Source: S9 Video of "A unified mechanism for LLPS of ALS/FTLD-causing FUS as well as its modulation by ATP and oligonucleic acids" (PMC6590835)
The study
The authors use NMR and differential interference contrast (DIC) microscopy on purified, tag-free FUS and its separate domains. They ask what drives liquid–liquid phase separation of FUS and whether ATP, RNA and single-stranded DNA (ssDNA) affect it.

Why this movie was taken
It is one of a set of samples in which one FUS domain is mixed with one oligonucleic acid at a chosen molar ratio. Here the protein is the C-terminal domain (CTD, residues 371–526) with its zinc finger folded, mixed 1:1 with telomeric ssDNA, (TTAGGG)4. There are no cells. According to the methods, samples were 50 µl with 20 µM protein in 5 mM sodium phosphate, pH 6.0, with 1 mM MgCl2 and added ZnCl2, imaged at 25 °C. It is a single grey DIC view with no fluorescent marker; contrast comes from differences in refractive index. The black side bars are not part of the image. Frame interval, time since mixing and scale are not given.

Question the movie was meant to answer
Does this mixture look uniform or phase separated, and if any objects are visible, what are their number, size, shape and behaviour over time?

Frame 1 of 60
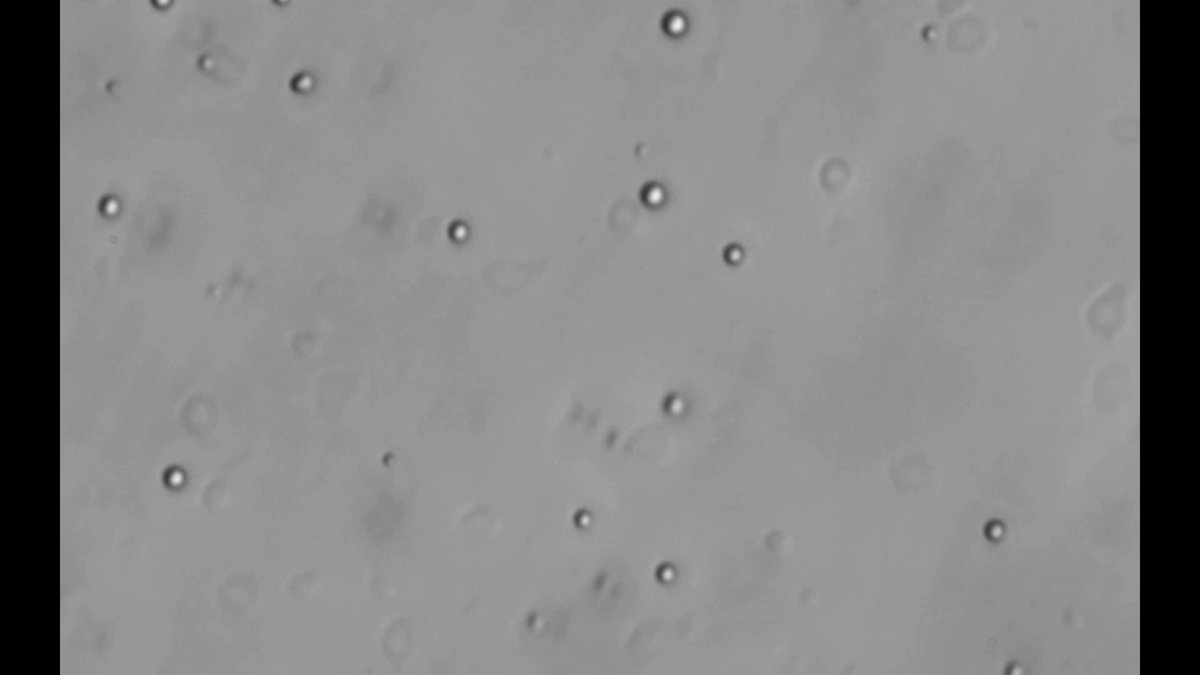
The FUS C-terminal domain appears to have demixed with its DNA partner, leaving small protein- and DNA-rich droplets in a dilute solution. This piece of FUS has a folded, zinc-holding finger between two flexible arginine- and glycine-rich (RGG) stretches and ends in the nuclear localization signal. It lacks the tyrosine-rich prion-like N-terminal domain, whose tyrosines pair with RGG arginines in full-length FUS (PMC5927716). In other work this C-terminal piece does not phase separate alone, but nucleic acid makes it do so, and NMR points to binding at its 25 arginines and 4 lysines (PMC11346406). The 24-base telomeric strand can probably hold several arginines at once and bridge several proteins, while each RGG chain holds more than one strand, so a network could condense. In that work a little nucleic acid drives condensation and an excess dissolves it. The 1:1 sample tests where this pair sits on that curve.

At this moment about a dozen sharply focused, nearly circular bodies lie scattered and mostly separate. Much fainter rings also appear; these may be similar bodies at other depths or material on the glass, which their motion should tell apart. Roundness fits a liquid shaped by surface tension and argues against fibrous aggregates. DIC cannot show composition, and a single frame cannot show fluidity; fusion, relaxation to a sphere or wetting would test that.

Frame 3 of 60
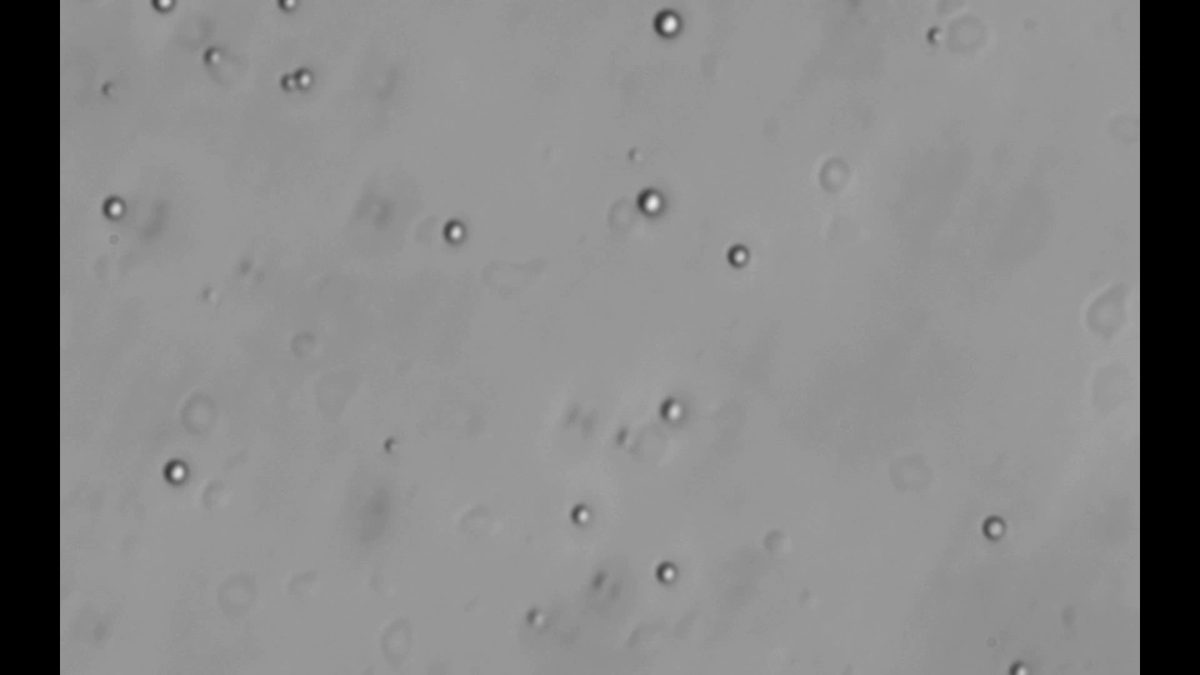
The droplets are diffusing freely through the dilute solution, each jostled by thermal collisions with solvent. The sharp bodies shift by about one diameter or less, and neighbours go in different directions, so this is Brownian motion rather than flow. One of the smallest moved farthest, as expected if drag falls with size, though a single step proves little. Droplet number is otherwise steady, and only one isolated lower droplet loses some of its contrast, probably by changing depth, so no growth or dissolution shows yet.

One apparent droplet, slightly elongated before, now resolves into two small ones side by side. Surface tension opposes spontaneous splitting, so these were probably two droplets overlapping along the light path, or a loose pair that turned. Whether they touch is unclear; if they do and are liquid, they may fuse, which would test fluidity.

The faint rings hold their places while the droplets around them wander. They are therefore probably material stuck to glass or marks in the optics, not free droplets at other depths.

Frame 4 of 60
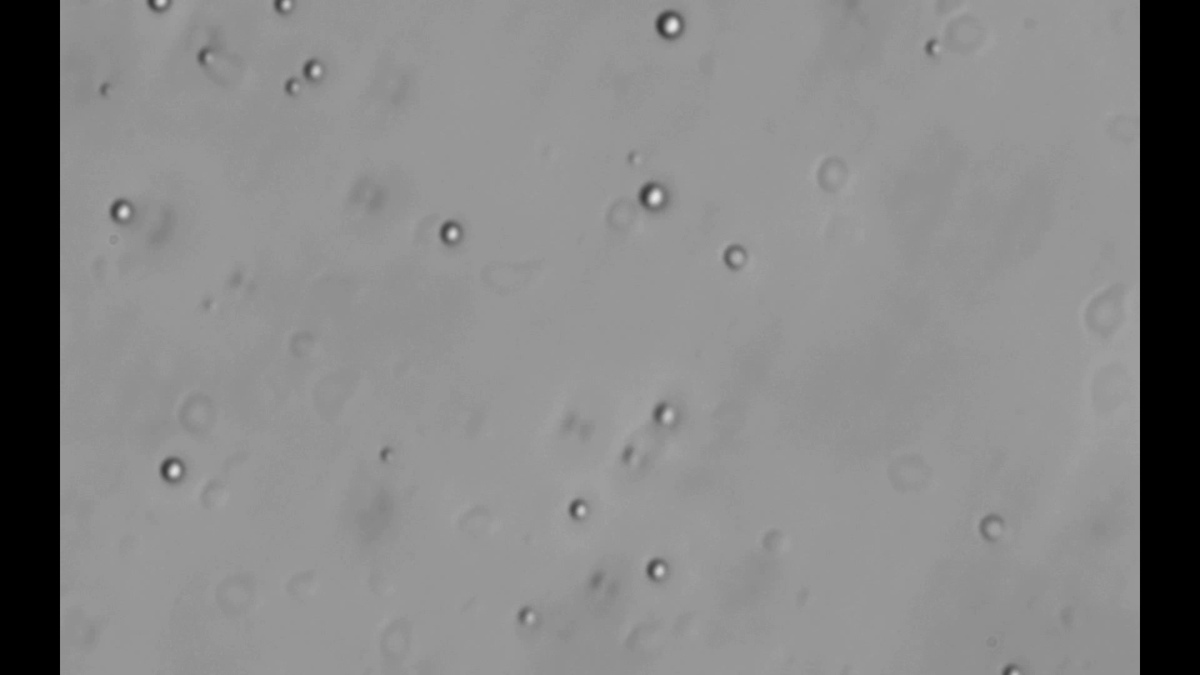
Two droplets are changing in a way that suggests they have reached a glass surface. Both lose their bright centres and a third to two fifths of their rim contrast in this step, and their outlines widen by about a tenth or less. A droplet that merely moved in depth could look the same, so settling on glass is still a guess, and dissolution is unlikely because the outlines do not shrink. If they have touched down, they should now stop wandering.

The two small droplets that lay side by side have drifted apart without fusing, and clear solution now separates them. They were not stably joined, which favours two droplets overlapping along the light path over a bound pair. Their separation says little about fluidity: they may never have touched, and like surface charge or a trapped solvent film can keep even liquid interfaces from merging.

The other droplets keep making unequal Brownian steps. The slight shared shift of the field also carries the faint rings, while a few camera specks stay put. The whole sample has therefore moved a little, and the rings probably belong to the glass rather than the optics.

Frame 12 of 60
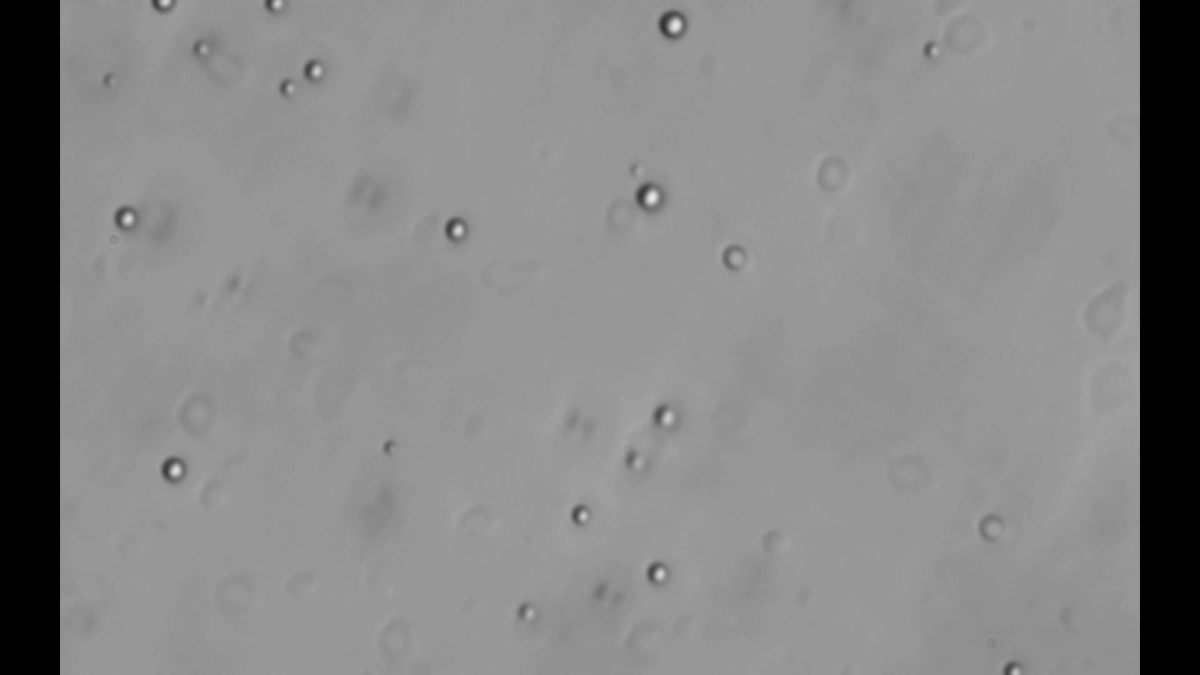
Two droplets have been captured, while the rest of the condensed phase persists as a dilute suspension. The two that lost their bright centres have almost stopped: they now shift by only a few hundredths of a diameter, far less than free droplets of similar size, and their contrast keeps falling. Arrest supports the earlier guess that they landed on glass rather than simply left focus. The slow fade while fixed in place may mean that they are flattening, because a thinner cap bends light less.

The free droplets bear out the size argument. The smallest have moved about half to one of their own diameters, the two largest only a fraction of theirs, as expected if drag rises with radius. Directions are mixed.

One tiny droplet drifts closer to a large one, then hovers just short of contact, while the pair that parted earlier stays apart. With so few real contacts, absence of fusion still cannot separate liquid from gelled droplets.

Several soft, blurred shadows also shift, unlike the fixed rings, so these are probably out-of-focus droplets and the first count was too low. Free droplets show no visible change in size, so coarsening, by fusion or by molecules passing between droplets, is undetectable on this timescale.

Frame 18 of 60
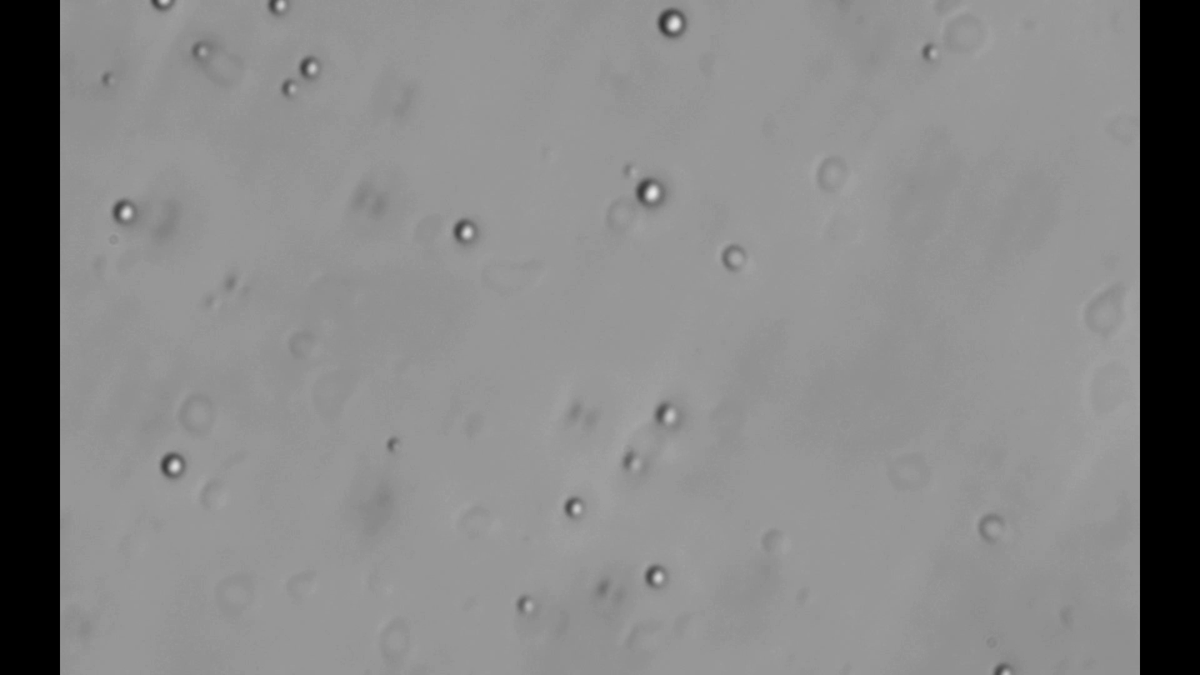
The condensed phase is still a sparse suspension that is neither growing nor dissolving. Droplets wander through solution without meeting, and their number and sizes match the last note. At 20 µM protein the dense phase can fill only a small share of the volume. Gaps of many diameters probably make collisions rare, so missing fusion may reflect spacing as much as surface charge or stiffness.

Two mid-sized droplets move farthest, just under half a diameter and in opposite directions, which again argues against flow. One of the smallest moves less than they do, so I put the size argument too firmly: drag sets the average wandering, not each short path.

The tiny droplet beside a large one keeps its gap, but the two shift in different directions, so they are probably not bound. The two pale-centred bodies stay fixed while free droplets move around them, strengthening the view that they are stuck to glass. Liquid or gel remains undecided.

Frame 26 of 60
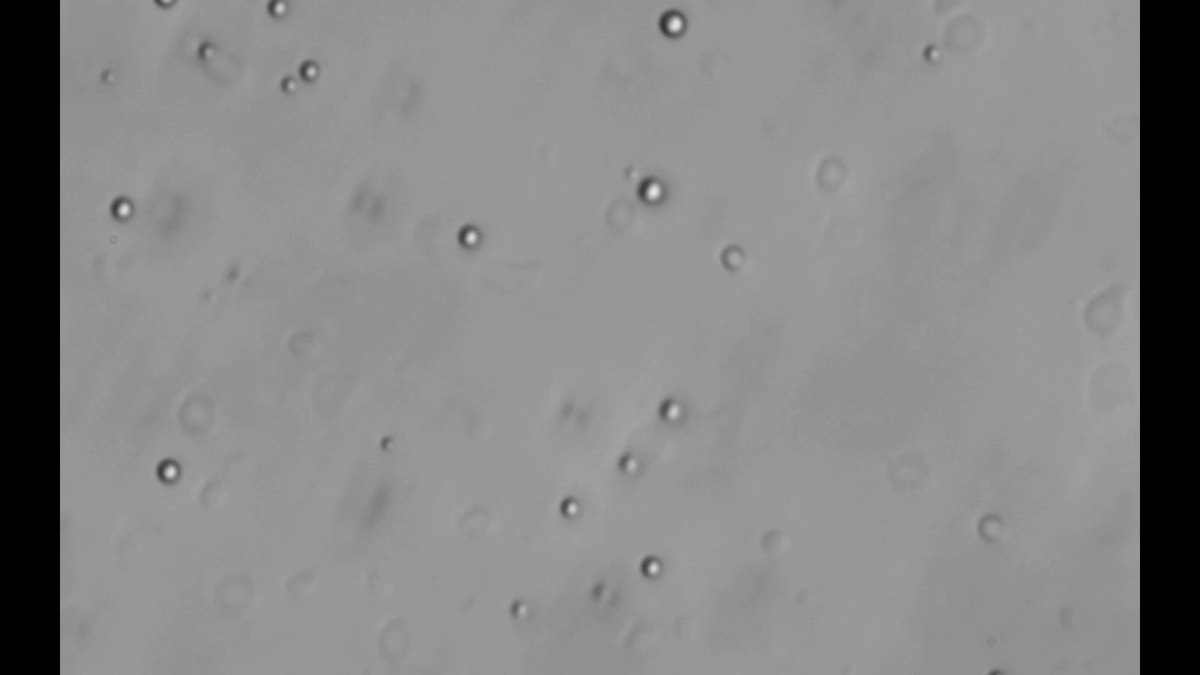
The droplets remain separate and keep exchanging places with solvent by thermal motion, in depth as well as sideways. One mid-field droplet sharpens while a droplet in the upper cluster loses its bright centre. These look like opposite focus shifts, not condensation here and dissolution there, so apparent size alone is a poor measure of growth.

Most sideways steps are under half a diameter. Several droplets in the lower half share a sideways component, but a close neighbour goes the opposite way, so any weak drift rides on Brownian motion. The two pale-centred bodies again stay put.

Two close neighbours in the upper cluster draw slightly nearer, and the tiny droplet edges toward its large partner, yet neither pair touches; another pair in mid-field moves apart. Neighbours therefore show no consistent attraction, and without contact their fluidity stays untested. A droplet slipping past the field edge is leaving view, not dissolving.

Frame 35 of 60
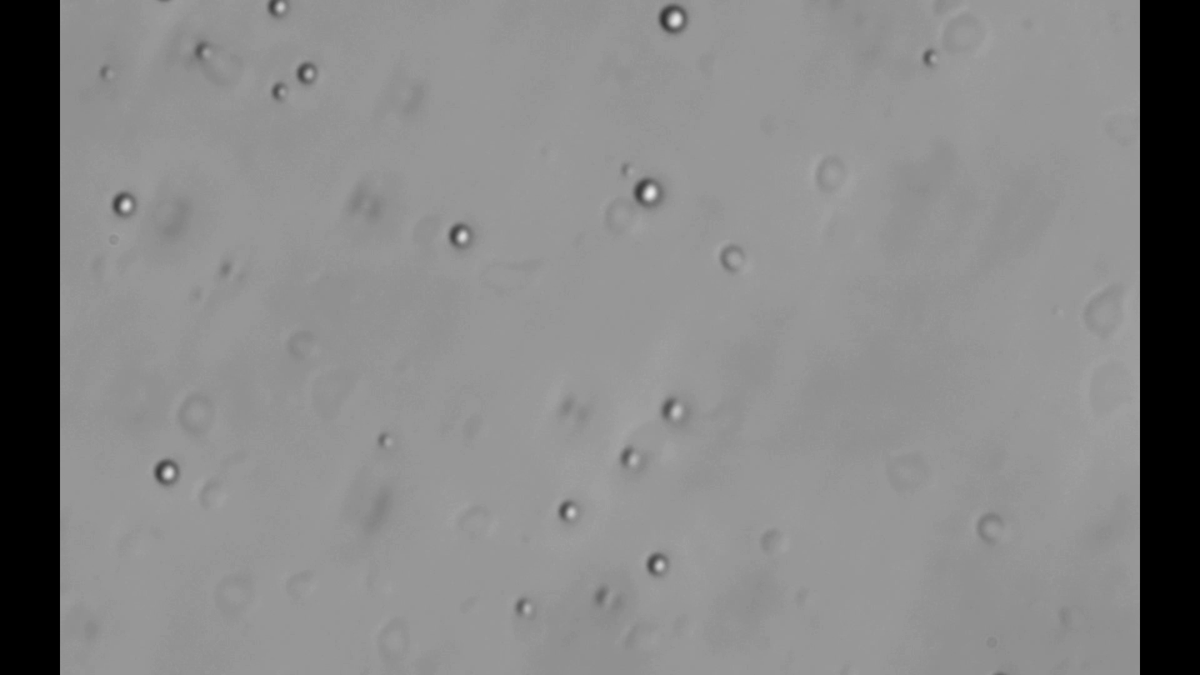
The droplets are still diffusing as separate bodies, with no sign of merging, growth or dissolution. The two upper-cluster neighbours that had drawn nearer now drift apart to more than their earlier spacing, so that approach was probably chance rather than attraction. Two lower droplets reverse their sideways movement from the last interval, while a mid-field droplet moves about a third of its diameter the opposite way. Such reversals and mixed directions weaken the shared drift suggested in the last note.

The tiny droplet and its large partner shift sideways together but separate slightly in the other direction, so their gap widens a little. Being dragged by the same solvent could explain the shared part without a bond, and one small step proves little. The two bodies that probably stuck to glass stay put and keep fading.

This wandering depends on solvent viscosity and droplet radius. It says almost nothing about the protein–DNA network inside the free droplets, so liquid or gel remains open.

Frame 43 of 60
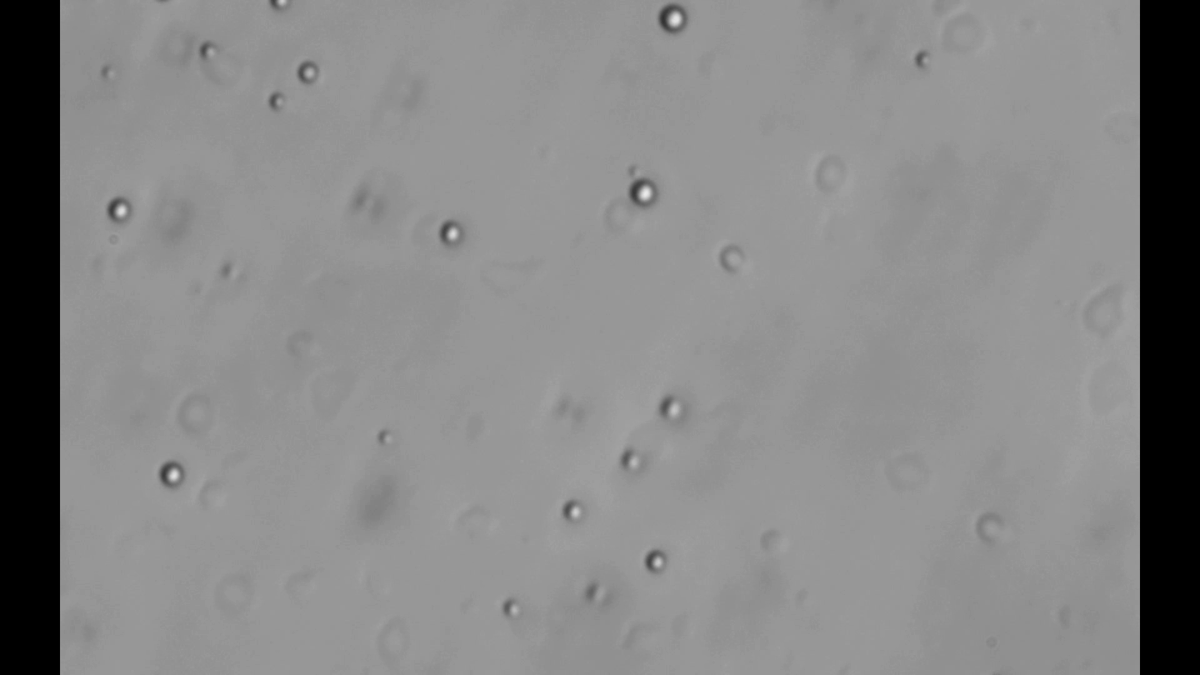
A third droplet now seems to be captured by the glass, this time with the arrest itself in view. The larger of the two upper-cluster neighbours wanders like any free droplet at first, then stops abruptly around frame 39; afterwards its steps are about ten times shorter, only a few hundredths of its diameter. Its contrast begins to fall as soon as it stops, which repeats the course of the two earlier captures. Its smaller neighbour keeps wandering and moves farther away, so the arrest is not a change in the whole solution. Attraction of the charged protein–DNA surface to glass is a plausible cause but is not tested here.

The tiny droplet and its large partner drift toward each other, leaving almost no visible gap. Both keep their own outlines, with no bridge between them. They may still be separated by solvent, or by depth that this view flattens, so this is not yet evidence against fusion.

Elsewhere, a small lower droplet makes one of the longest moves, over half its diameter, while the large droplet near the upper edge hardly shifts. A blurred shadow broadens in the lower left, probably a droplet moving farther from focus rather than swelling. Free, in-focus droplets keep their sizes, so coarsening remains undetectable.

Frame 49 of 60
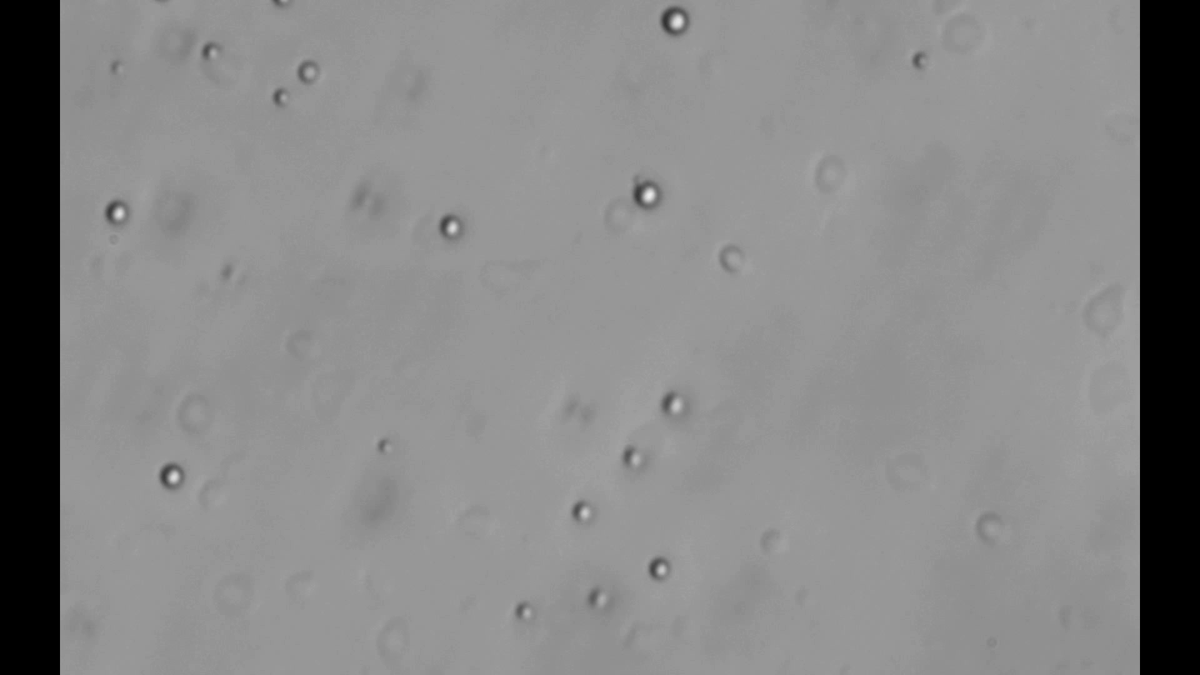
The newly captured droplet in the upper cluster stays fixed and visibly pales, as if flattening onto the glass. Its rim contrast drops by about a fifth while its outline widens by a few percent, whereas its free neighbour a short distance away keeps its contrast and keeps moving. If it is spreading, the protein–DNA material can flow at least slowly, though a small focus change could add to the dimming.

The tiny droplet has reached its large partner in projection. The narrow gap closed over this interval, and the tiny body now shows as a small bump on the large one's rim. The large droplet otherwise stays round, so this could be first contact, the start of fusion, or one droplet passing above or below the other. If the material is liquid and the surfaces truly touch, surface tension should pull the bump in and restore a circle. A bump that lasts would suggest sticking without fusion, whereas a reopening gap would favour overlap in depth.

Elsewhere, the smallest droplets wander farthest, up to over half a diameter. Many free droplets step the same sideways way while the bodies stuck to glass do not, so a weak flow of solution may be added. One lower droplet sharpens as it moves toward focus.

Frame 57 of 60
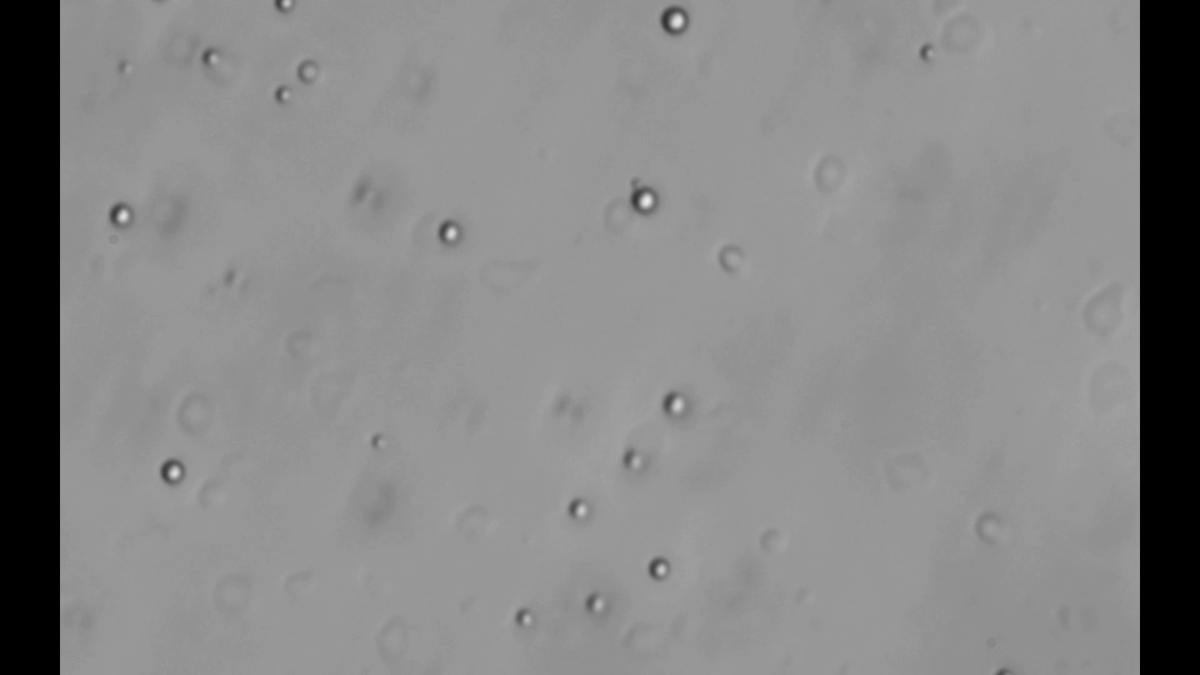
The tiny droplet stays at its large partner's rim and travels with it, still without fusing. The large one moves about a fifth of its diameter and the tiny one follows by nearly the same amount. Their spacing stays close to contact, although the tiny body alternates between a bump on the rim and a just separate outline. Before they met, the two moved independently, so this joint movement favours weak adhesion or the strong drag that slows surfaces separating through a thin solvent film. Overlap in depth remains possible. Neither changes visibly in size, so surface tension has not drawn them together; a charged surface, a trapped film or a stiff interior could each explain that.

In the upper cluster, the captured droplet keeps its place and fades further while its outline widens slightly, which again fits slow flattening on glass.

Elsewhere, the smallest droplets again wander farthest, more than half a diameter, while the large one near the upper edge hardly moves. Directions are mixed, so the weak drift I suggested is not sustained. A droplet appears at the lower edge, probably diffusing into view rather than newly condensing. Free droplets show no measurable coarsening or dissolution.

